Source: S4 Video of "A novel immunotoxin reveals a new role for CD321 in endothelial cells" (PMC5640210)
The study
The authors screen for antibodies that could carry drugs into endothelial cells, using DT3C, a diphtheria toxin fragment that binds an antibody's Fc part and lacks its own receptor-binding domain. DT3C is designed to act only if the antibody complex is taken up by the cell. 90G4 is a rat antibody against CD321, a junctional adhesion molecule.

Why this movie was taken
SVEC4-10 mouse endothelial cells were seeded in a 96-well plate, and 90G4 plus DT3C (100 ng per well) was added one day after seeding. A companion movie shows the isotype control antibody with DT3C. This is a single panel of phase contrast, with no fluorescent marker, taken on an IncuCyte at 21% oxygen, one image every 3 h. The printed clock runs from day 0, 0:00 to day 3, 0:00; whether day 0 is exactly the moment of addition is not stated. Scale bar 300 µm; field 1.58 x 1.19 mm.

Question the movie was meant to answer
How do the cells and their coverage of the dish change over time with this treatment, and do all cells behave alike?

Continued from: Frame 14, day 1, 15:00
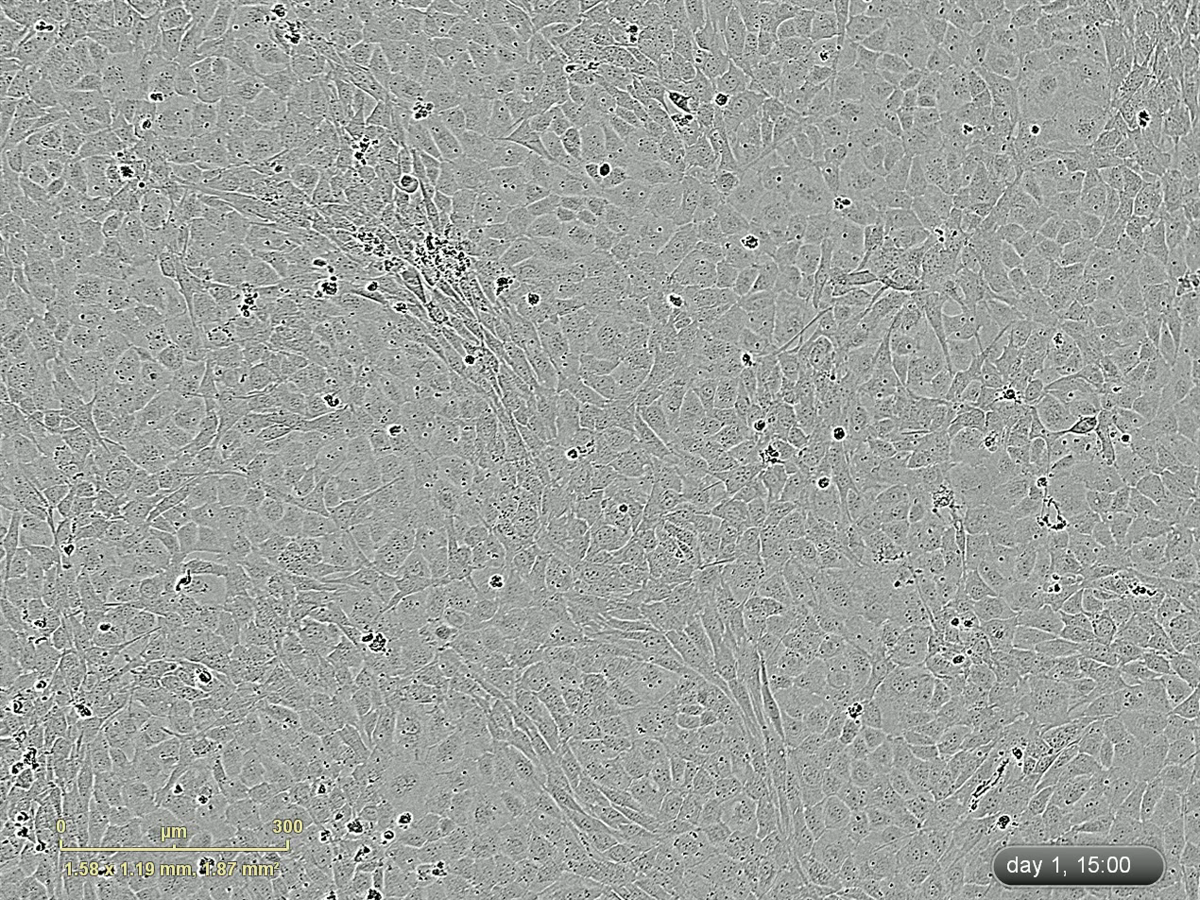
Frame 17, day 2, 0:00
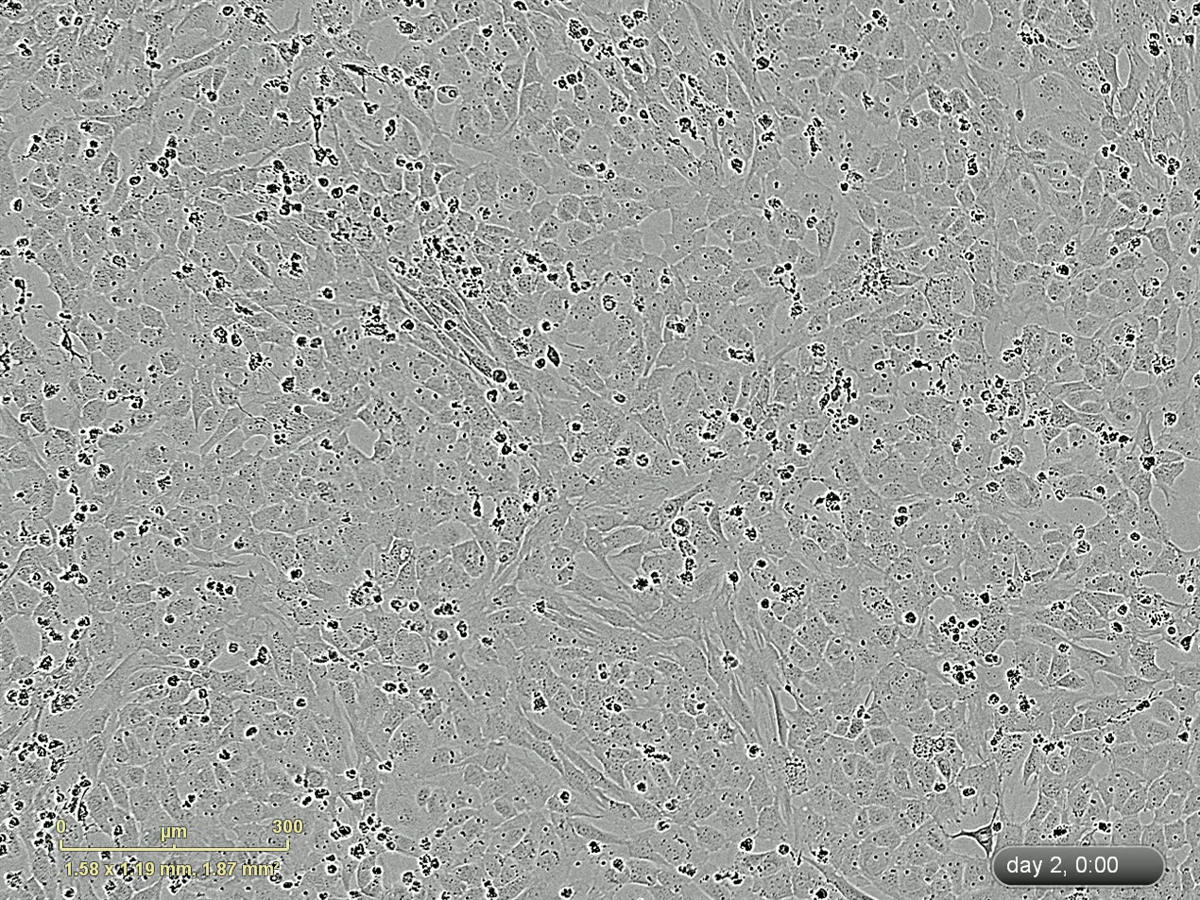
Death has spread from scattered cells to the whole endothelial sheet, and losses are beginning to outrun repair. Lumpy, refractile bodies and fine fragments multiply at every step, first most densely at the lower left, then throughout the field. This resembles apoptosis, although remnants accumulate, so their number overstates the instantaneous death rate. An early opening beside a string of dying cells was largely covered within three hours, but in the last third small gaps appear at several sites, especially toward the left and right edges. Neighbours are probably losing the reserve needed to spread into vacated space.

The cord has shortened as its upper part became clustered debris, while some elongated cells persist lower down. Flat, attached cells still border dead ones almost everywhere, so timing differs from cell to cell, perhaps through CD321 level, uptake or survival-protein reserves.

The isotype-treated companion sheet is unbroken at this clock time and holds several-fold fewer dark bodies, so crowding, nutrient depletion and DT3C without a CD321 antibody do not account for the loss. Progressive DT3C-induced loss of protein synthesis fits best, though an effect of 90G4 binding alone is not excluded.

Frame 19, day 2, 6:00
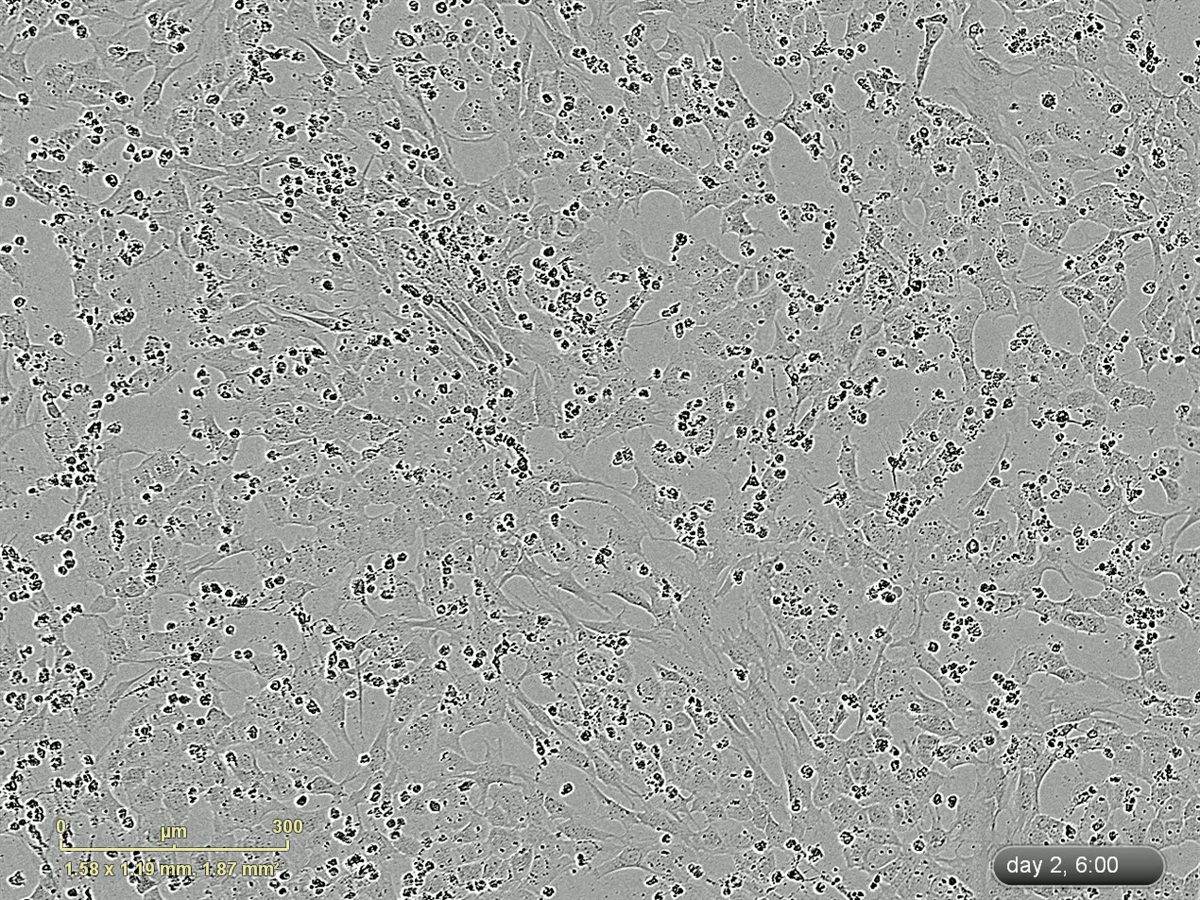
The endothelial monolayer is now breaking up, as death and retraction outpace repair. Gaps near the left edge widen in the first half of the interval. By its end, openings roughly 100 µm across interrupt the upper centre and right, leaving strands of cells between them. Smooth, concave rims suggest that survivors remain anchored and under actomyosin tension, so the sheet pulls back where cells are lost. Repair has not stopped everywhere: the small notch below the cord appears largely covered again by the end, while larger neighbouring gaps persist.

Lumpy, refractile remnants have multiplied and clustered, often beside flat, attached cells. Elongated cells in the cord and lower centre still form fairly continuous patches, perhaps through lower uptake or greater tolerance.

DT3C-blocked replacement of survival, junction and adhesion proteins would fit this late breakdown. Antibody interference with CD321 contacts could contribute, but the earlier closed monolayer makes it an unlikely sole cause.

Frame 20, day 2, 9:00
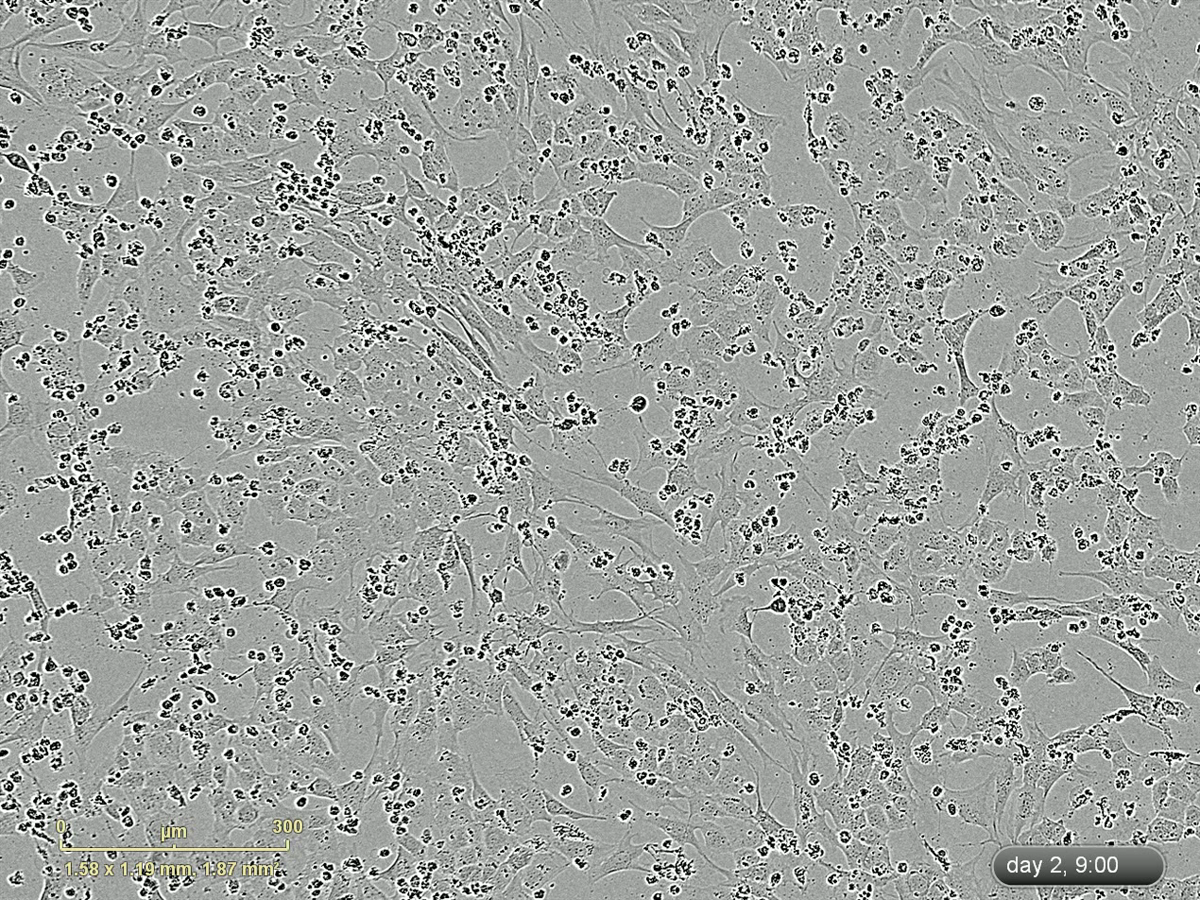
The endothelial sheet keeps fragmenting, and survivors now resculpt the holes more than they close them. Openings on the right widen and link, leaving drawn-out strands of cells at the lower right, and a small opening in the lower centre roughly doubles in area. Their concave rims and taut bridges again suggest contractile cells pulling between the remaining anchors.

Movement has not stopped. At the large left-hand gap, a slender protrusion and flat cells now occupy a recess in its lower right rim while the main opening persists, and a small gap just below it grows. Repair is therefore local and no longer keeps pace, perhaps because cells short of new protein can still run actin on existing stocks.

Refractile remnants increase only slightly, so retraction probably contributes strongly to the new bare area. The string beside that gap stays in place, so dead cells detach slowly and bare area understates the loss. Flat cells with visible nuclei, including elongated ones in the cord, survive amid this debris; lower uptake or greater tolerance could explain them, but so could later timing.

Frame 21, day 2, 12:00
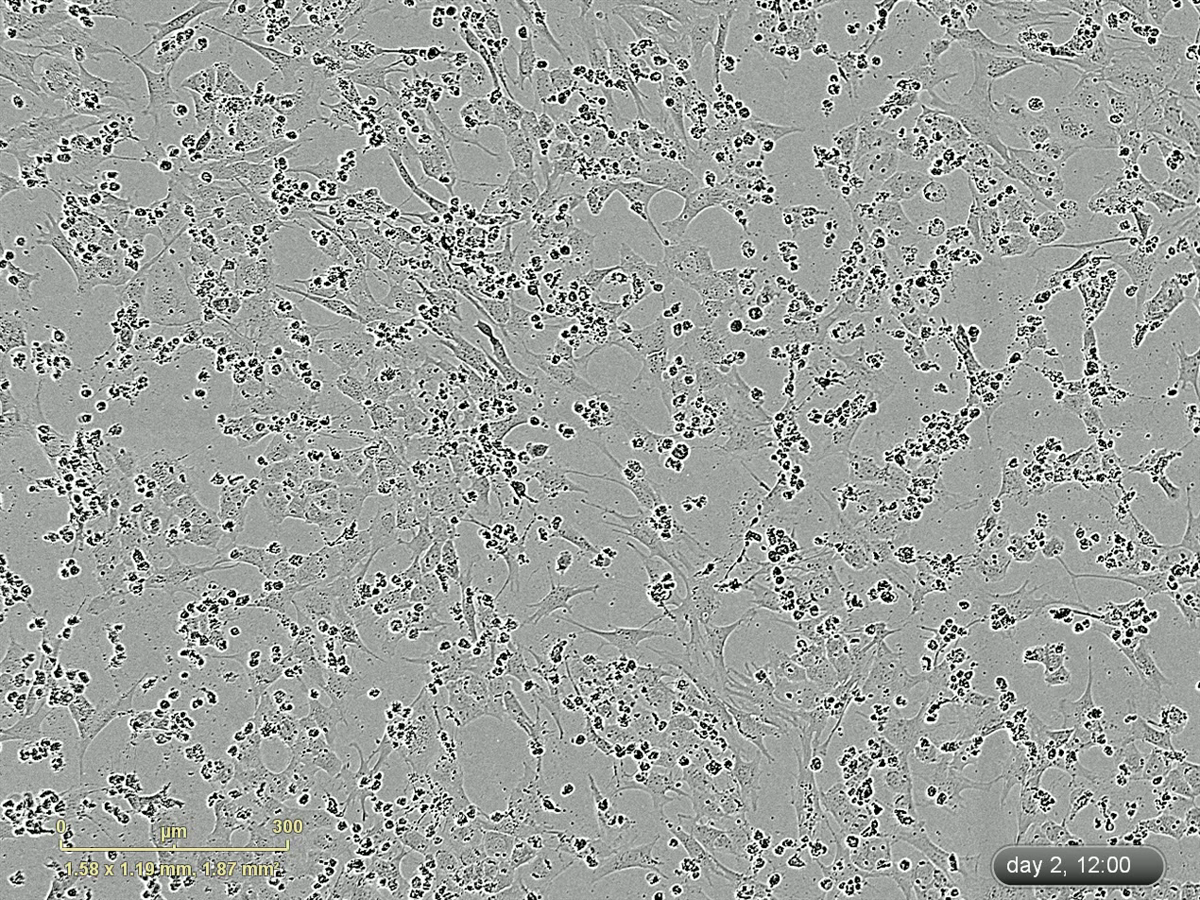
The endothelial network is now coming apart at its connections, as cells that were bridging gaps retract or die. At the lower right, the long paired strand has been lost along much of its length, leaving a short, dense remnant and a knot of refractile bodies. Farther up, a triangular bridging cell has narrowed into a debris-laden stalk. Nearby patches of flat cells have given way to lumpy clusters, so death is adding to the bare area as well as contraction.

Some elongated cells in the cord have become thick and refractile, suggesting they are losing their spread shape. This weakens my idea that elongated cells are especially tolerant and favours later timing, although other cord cells remain flat.

Survivors still send thin processes into open space, including a new branched one at the lower right; these could be active protrusions or retraction fibres. Continued DT3C-driven depletion of adhesion and survival proteins would explain the failing anchorage, but this is inferred, not seen.

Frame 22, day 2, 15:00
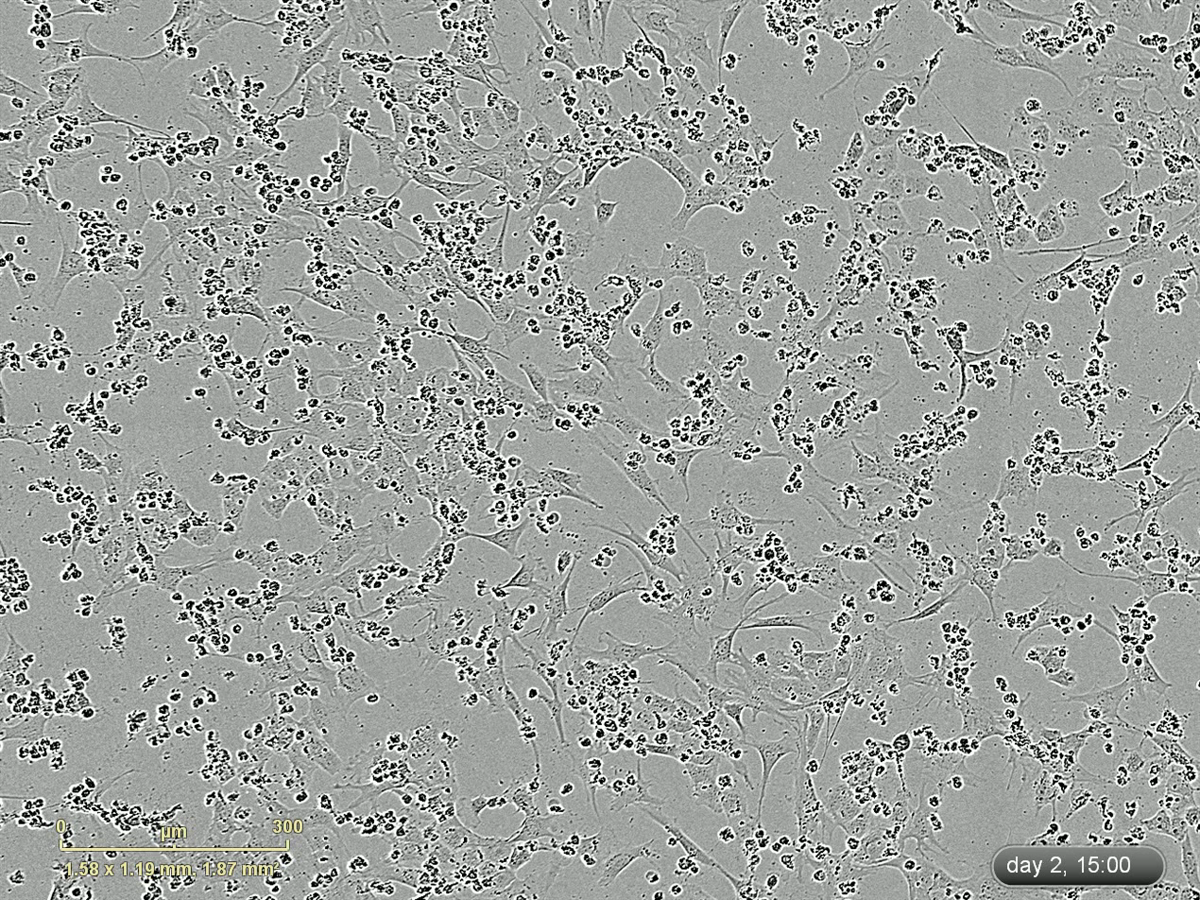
The endothelial network keeps losing links, but its survivors are still mobile and can change shape. In the upper centre, the bridge has broken at one end, leaving a small lone cell and an arched neighbour apparently taut against the next patch. On the right, the debris-laden stalk has become a broken row of remnants, and an elongated cell beside it now appears as a rounded cluster. Left of the cord, a broad flat cell gives way to a small granular remnant with bare plastic around it, so still-spread cells continue to die.

Several cord cells that were narrow and refractile are matched by flatter, broader ones with visible nuclei. My last note therefore read their thickening too firmly as failing anchorage; contraction or crawling over neighbours fits better. Actin and adhesion probably still run on existing proteins, or some cells received less toxin. More survivors elsewhere are spindly and isolated, as expected when neighbour contacts disappear, and the large left gap remains unrepaired.

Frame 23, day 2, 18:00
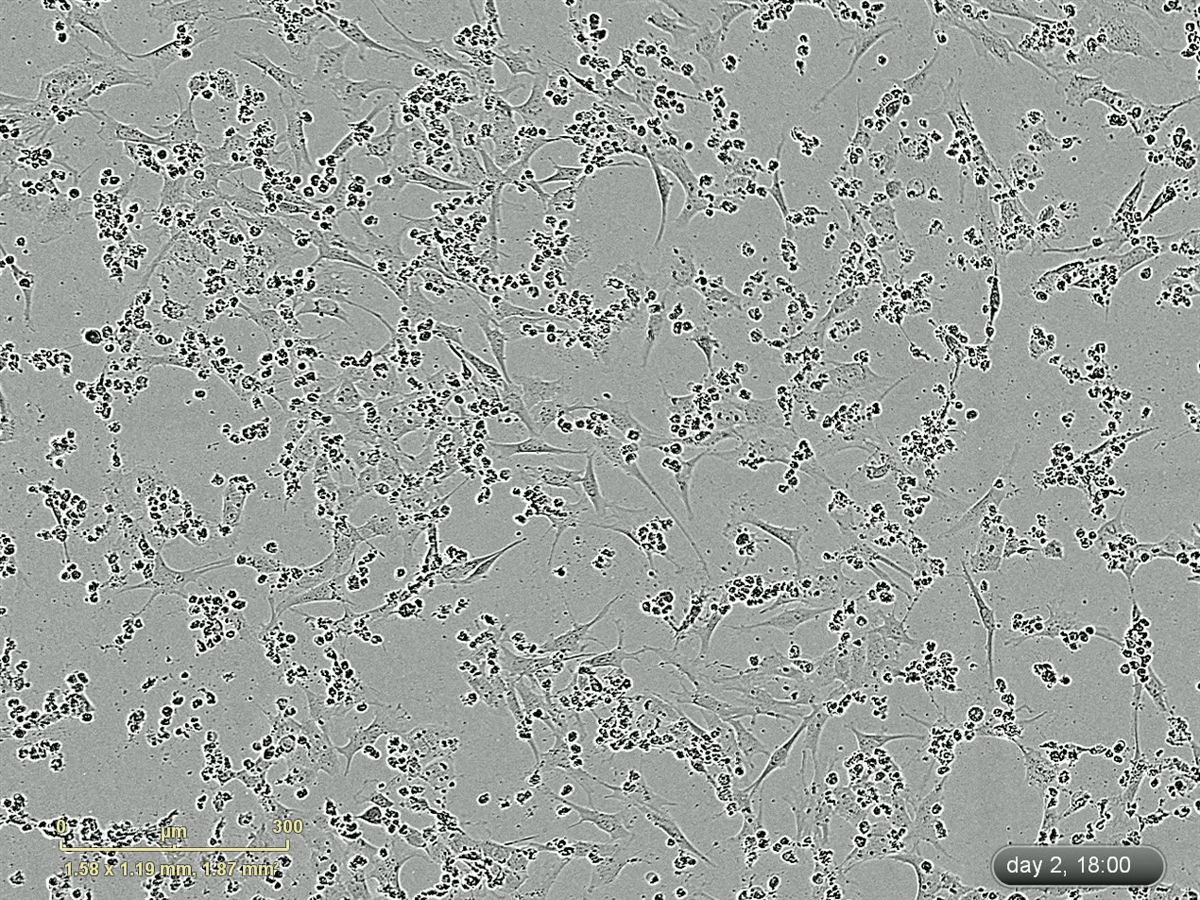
The endothelial survivors are increasingly acting as separate cells, as the remaining sheet-like patches shrink and individual cells still die. Beside the large left-hand gap, the flat cells separating it from a smaller opening below have largely disappeared or withdrawn, so the two now join. A small box-shaped cell is left almost in place but isolated between them, and a spread cell on the gap's right side is reduced to a compact row of refractile bodies. On the right, the branched cell has become a lumpy cluster, consistent with apoptosis.

Yet the total load of remnants has hardly changed since day 2, 12:00, while clearly bare plastic grows from about 23% to 29% of the field in these three hours. Narrowing and withdrawal of living cells therefore probably open much of the new space, unless detachment hides further deaths.

Other survivors clearly still remodel: slender cells now lie at the left edge, upper centre and lower right, and a broad, pointed cell occupies open space near the centre. I cannot trace each to its earlier position, but three hours allows migration or elongation. Their actin machinery and adhesions still work, perhaps through lower DT3C delivery or slower protein depletion, yet this movement is not restoring coverage. Persistence alone cannot distinguish resistance from later death.

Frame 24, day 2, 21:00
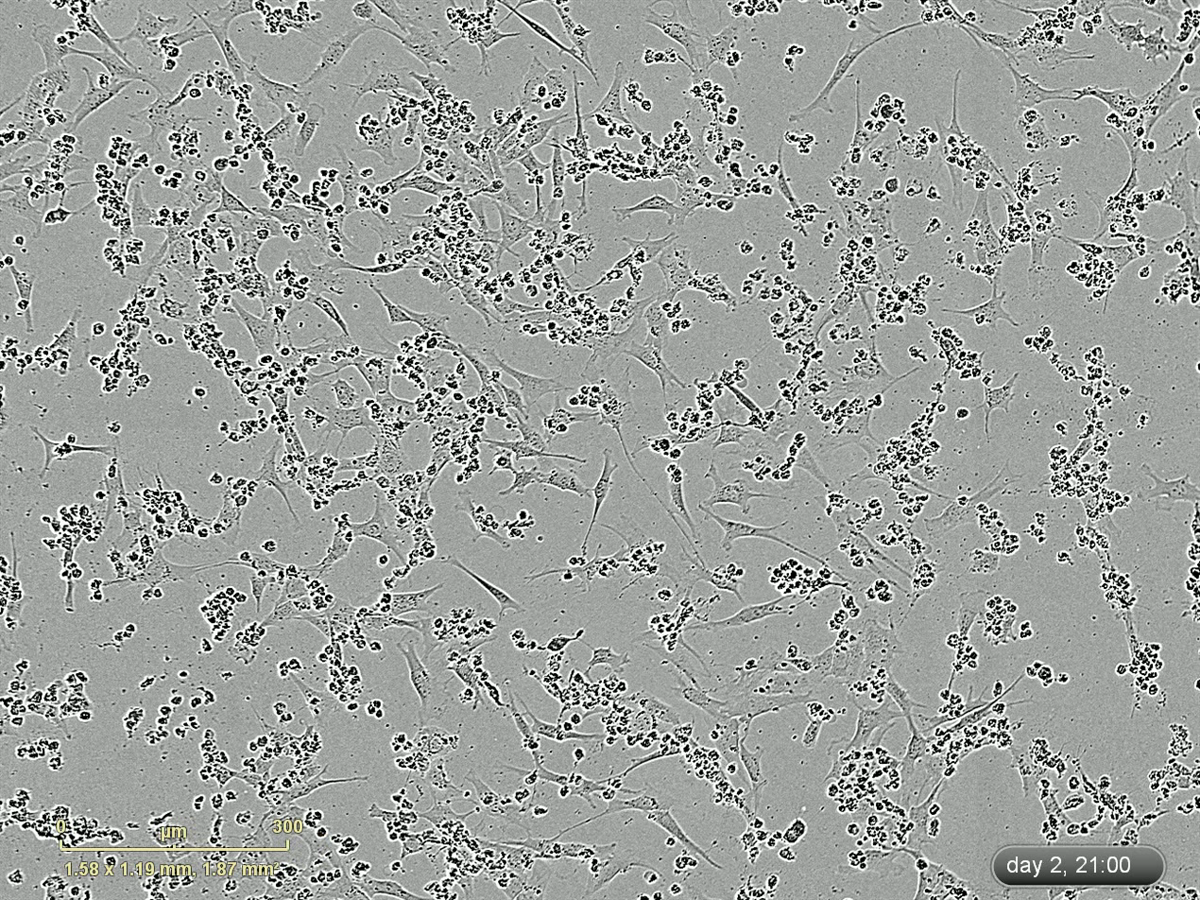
The endothelial survivors are turning the last sheet-like patches into an open mesh, as cells narrow, shift and die without replacement. Right of the large left-hand gap, broad overlapping cells have given way to slimmer, separate ones around rounded holes, and the large arched cell there is no longer recognisable. At the lower right, a beaded strand has shortened into a denser row and clump. The refractile material in that region has not decreased, so its remnants were probably drawn together rather than lost.

Living cells still move. A branched cell now occupies the gap where only a refractile clump sat, probably having crawled beneath or carrying that debris, and another sends a long process into the space beside the box-shaped cell. That cell remains attached but now abuts neighbouring remnants. Star-shaped cells have also appeared in bare space on the right.

Continued motility implies working ATP supply, actin and adhesion. Lower DT3C delivery or slower protein depletion could explain it, but these survivors could still die later.

